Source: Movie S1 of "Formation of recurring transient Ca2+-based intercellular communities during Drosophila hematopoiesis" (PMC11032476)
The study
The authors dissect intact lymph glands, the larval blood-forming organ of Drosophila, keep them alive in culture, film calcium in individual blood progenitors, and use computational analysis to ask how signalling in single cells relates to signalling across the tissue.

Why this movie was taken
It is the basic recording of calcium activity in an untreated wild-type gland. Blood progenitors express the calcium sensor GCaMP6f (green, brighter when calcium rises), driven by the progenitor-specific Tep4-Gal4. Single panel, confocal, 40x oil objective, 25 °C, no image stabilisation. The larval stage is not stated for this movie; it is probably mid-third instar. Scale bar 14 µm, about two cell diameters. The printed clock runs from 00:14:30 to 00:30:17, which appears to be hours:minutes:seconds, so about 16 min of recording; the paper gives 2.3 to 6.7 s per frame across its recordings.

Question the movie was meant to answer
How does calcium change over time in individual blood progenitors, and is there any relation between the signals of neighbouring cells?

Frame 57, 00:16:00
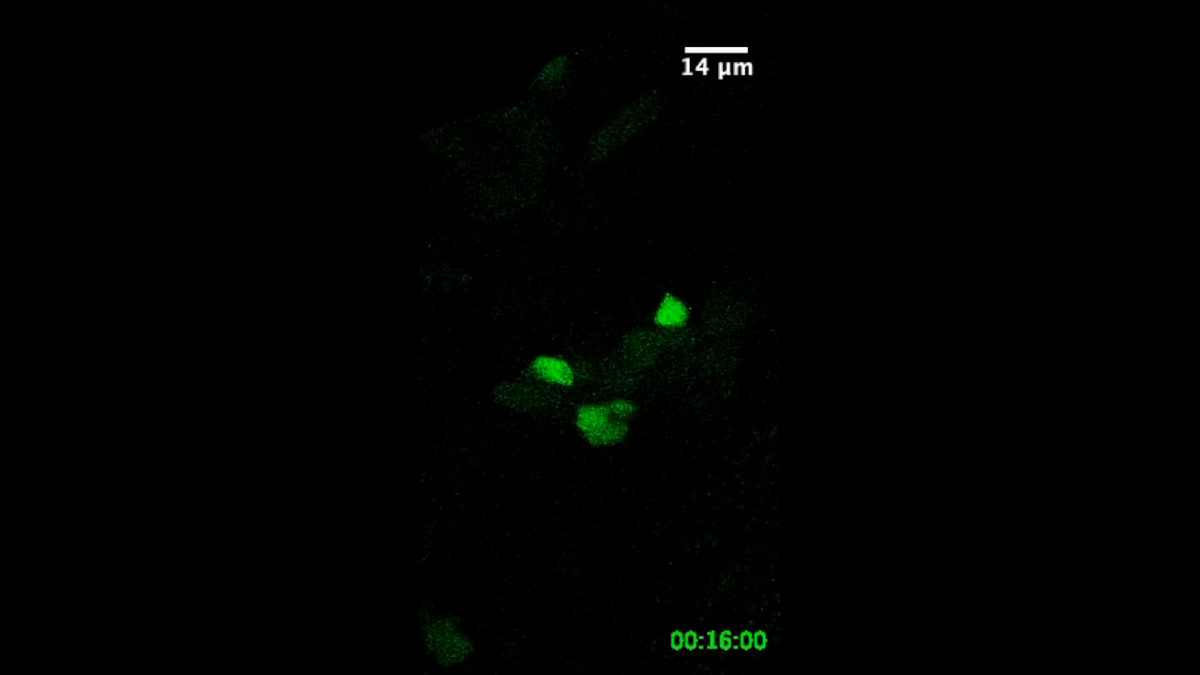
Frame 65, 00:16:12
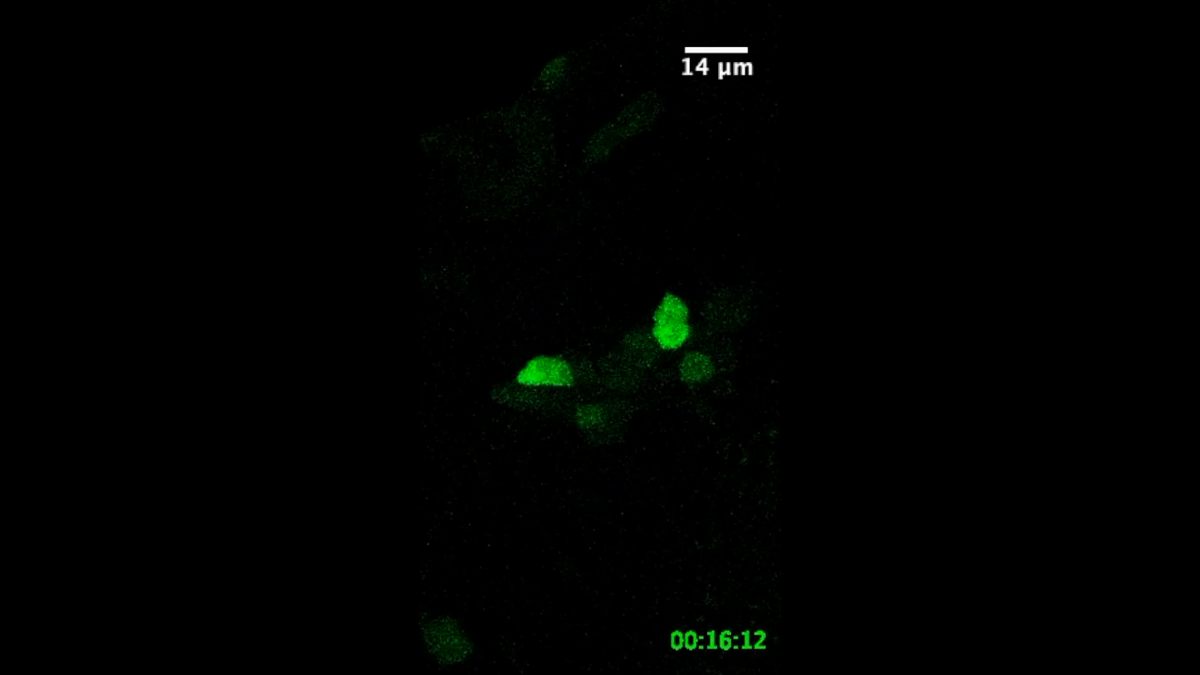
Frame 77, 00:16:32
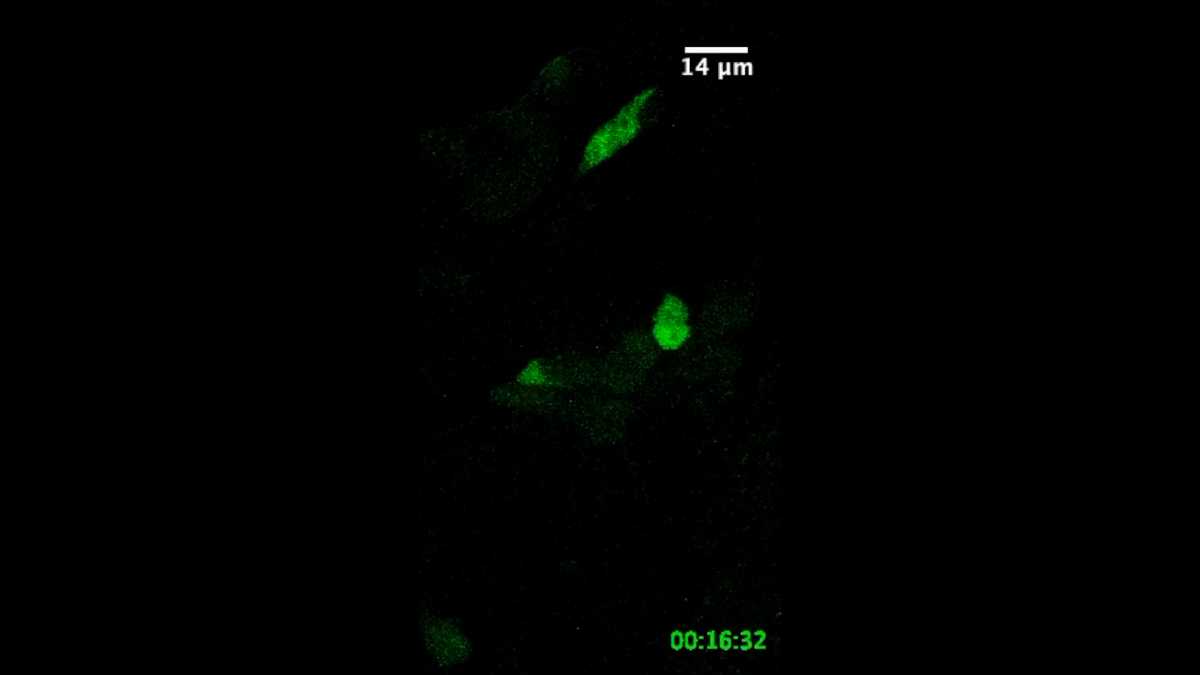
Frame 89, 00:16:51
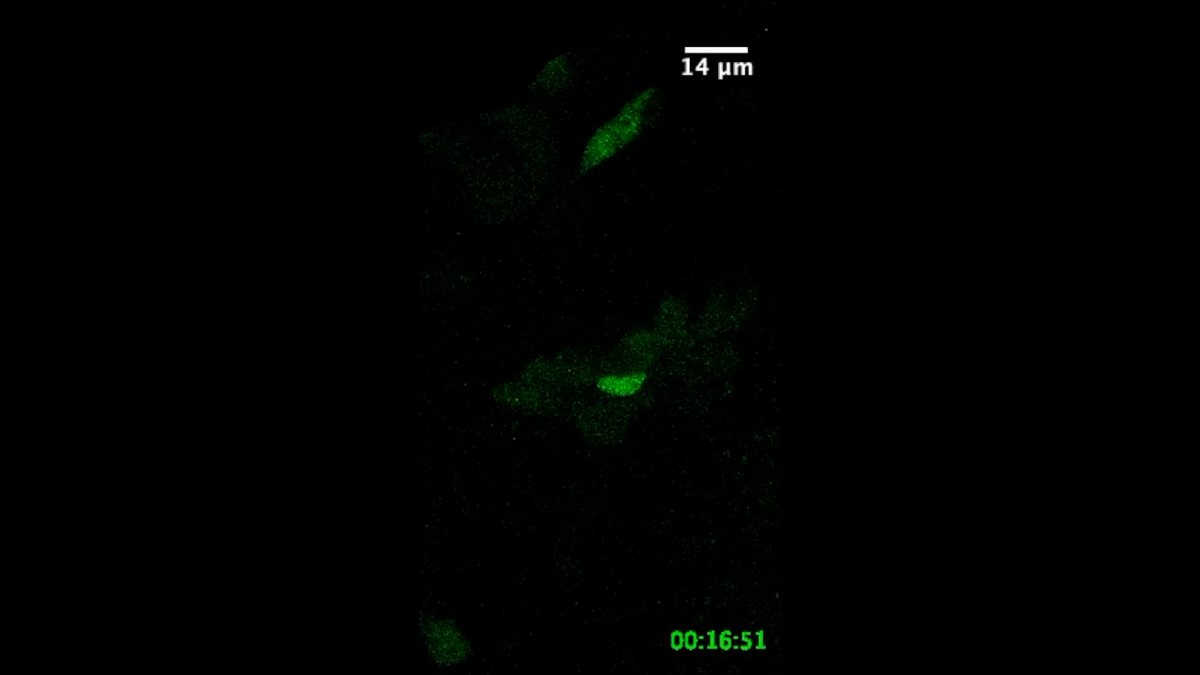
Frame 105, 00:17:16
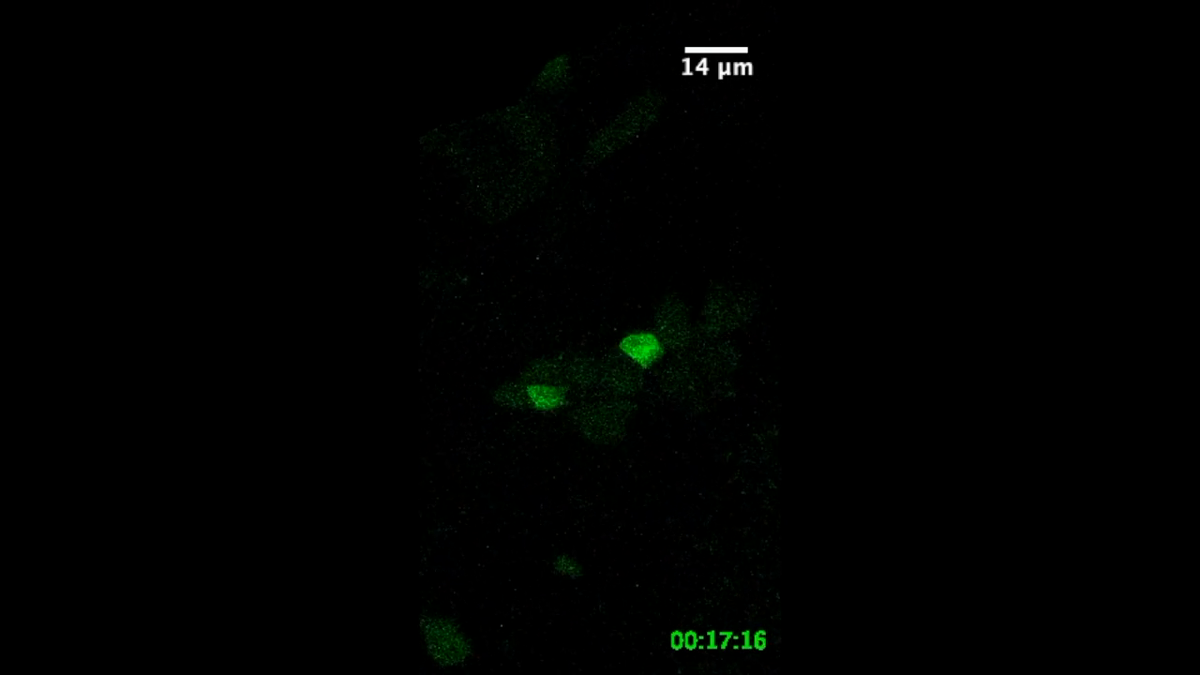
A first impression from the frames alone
One contact relays in both directions while the adjacent contact never visibly relays. The spindle and its band-facing neighbour fire within about one frame in several bouts, led by either cell (14:36, 16:25, 20:28, 29:13). The outermost cell, apparently touching the spindle, fires only by itself (19:30, 23:34, 26:52) and stays at rest when the spindle fires. It fires repeatedly, so it is competent. Inference: coupling belongs to particular contacts rather than to adjacency, which would divide the progenitors into small communication groups. Gap junction composition, lineage or cyst-like sister relations, or an unseen membrane gap could explain it.

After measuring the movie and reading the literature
Middle cell shares flashes with only one neighbour
In one row of three apparently touching fly blood progenitors, the middle cell shared calcium flashes with one neighbour in four of six bouts, with either cell leading, but in none of eight with the other neighbour, which flashed alone three times; this is too few to prove that the two contacts differ.

Three progenitors lie in a row away from the main band. The middle one, the spindle, meets a band-facing cell at one end and an outermost cell along its side. The movie holds 149 distinct images 6.4 s apart. This is one group in one gland; the other two movies are too short to show whether it repeats.

What is seen: spindle and band-facing cell flashed together in four of six bouts. The spindle led twice, its neighbour once, and once both rose in the same image. The other two bouts, missed by the first reader, were one solo by each cell. The outermost cell fired three times at full strength, alone, and stayed at rest in all five spindle bouts: none of eight joint. When it fired, the spindle rose slightly, mostly by spilled light; a very small true rise cannot be excluded. In this plane the silent border is longer than the relaying one, and brightness across the two is not consistently different. Drift, clipping and repeated images do not explain the pattern.

Do the two contacts differ? Four of six against none of eight gives p = 0.015, or 0.06 without chances soon after the partner's own flash. The group was picked by eye. The coincidence of the relaying pair (p = 0.007, the floor of the test) would not survive correction for 27 contacts, and a relay rate up to 37% at the silent border remains possible.

The rest of the gland is the useful comparison. In 25 presumed band contacts 14% of bouts were joint; 17 never co-fired and four did so in at least half, more unequal than one common rate allows (p = 0.0001 with a tolerance of two images). With one image it is 0.013, and 0.16 without doubtful cells. So a silent contact is ordinary here, and the relaying pair is the exception. This supports unequal coupling, with reservations, and reverses the first reader's emphasis.

Cause is untested: gap-junction content, a poorly receptive outer cell, an unseen gap and sister relation all remain. Fixed communication groups are not shown.

The source paper reports gap-junction relay, heterogeneous close pairs and recurrent hotspots, and suggests expression, matrix or clonal causes. In the parts read it does not score single contacts; Fig 3 and the SI figure pages were read by legend only. What remains new is a small count per contact. Scoring every contact in the authors' 12 wild-type glands would settle it.

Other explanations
The probabilities overlap, because these are not all exclusive.
1. Low common relay rate plus chance, showy pair picked by eye. For: 0 of 8 is ordinary; 3 C bouts; p = 0.007 does not survive 27 contacts; heterogeneity weak at +/-1. Against: one common rate rejected at +/-2 and +/-3 in both cell sets. 30%.
2. C is poorly receptive or refractory. For: fewest bouts; two chances within a minute of the partner's firing; anything before the movie start is unknown. Against: it fires at full strength; B, which fires with A, did not fire in C's three bouts. 20%.
3. Unseen gap, matrix or cell between B and C. For: one plane, no membrane marker; the source paper proposes matrix clusters. Against: long in-plane border, no consistently deeper dip than A-B. 20%.
4. A and B are sisters. For: spindle-shaped couplet only. No lineage test possible. A wide open bridge is unlikely: each fired alone with the other near rest (B 0.98x in A's solo, A 1.1-1.3x in B's). 10%.
5. Common trigger for A and B. For: same-image onset at 20:28; 6.4 s cannot order fast events. Against: alternating lead, two solos. 10%.
6. Repeated frames, drift, clipping, or spill posing as full firing: excluded.

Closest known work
Nearest: PMC11032476 (opened, the source): same tissue and movie, heterogeneous synchrony of close pairs, recurring groups, no fixed direction. Left as new: only the count per contact, 4 of 6 against 0 of 8 on one cell, and 17 of 25 band contacts with no joint bout. Its reference 9 (Ho et al. 2021, the earlier pair analysis) was not found in the open collection and not opened, and may hold closer data.
PMC10140546 (passages opened): mouse epidermal stem cells, 66% isolated spikes, 31% clusters; same sparse relay, no coupled versus silent contacts in the passages read.
PMC5317010 (passages opened): fly wing disc, gap-junction-dependent waves and confined spikes; different tissue, mostly tissue-wide.
PMC12259129 (opened by keyword): ring canals in larval fat body; nothing on calcium or lymph gland found.
PMC3997029, PMC4126407 (abstracts only): astrocyte models with non-uniform coupling topology; same idea, simulated.

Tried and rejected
Repeated images (recounted in distinct ones); light spill as hidden full firing; drift; clipping; inability of C to fire; a consistent leader in A-B. First automated segmentation failed on a library version; the second mixed cells, so band contacts used hand-placed ROIs, and were retested without three doubtful cells. A small flashing spot beyond A (x 561, y 219) rose with A at 14:42, but with B's solo at 22:42 and without A or B at 20:09; not used as evidence of a longer chain. An earlier statement that the border dip is shallower at B-C was withdrawn: the lowest A-B value lies inside cell A.

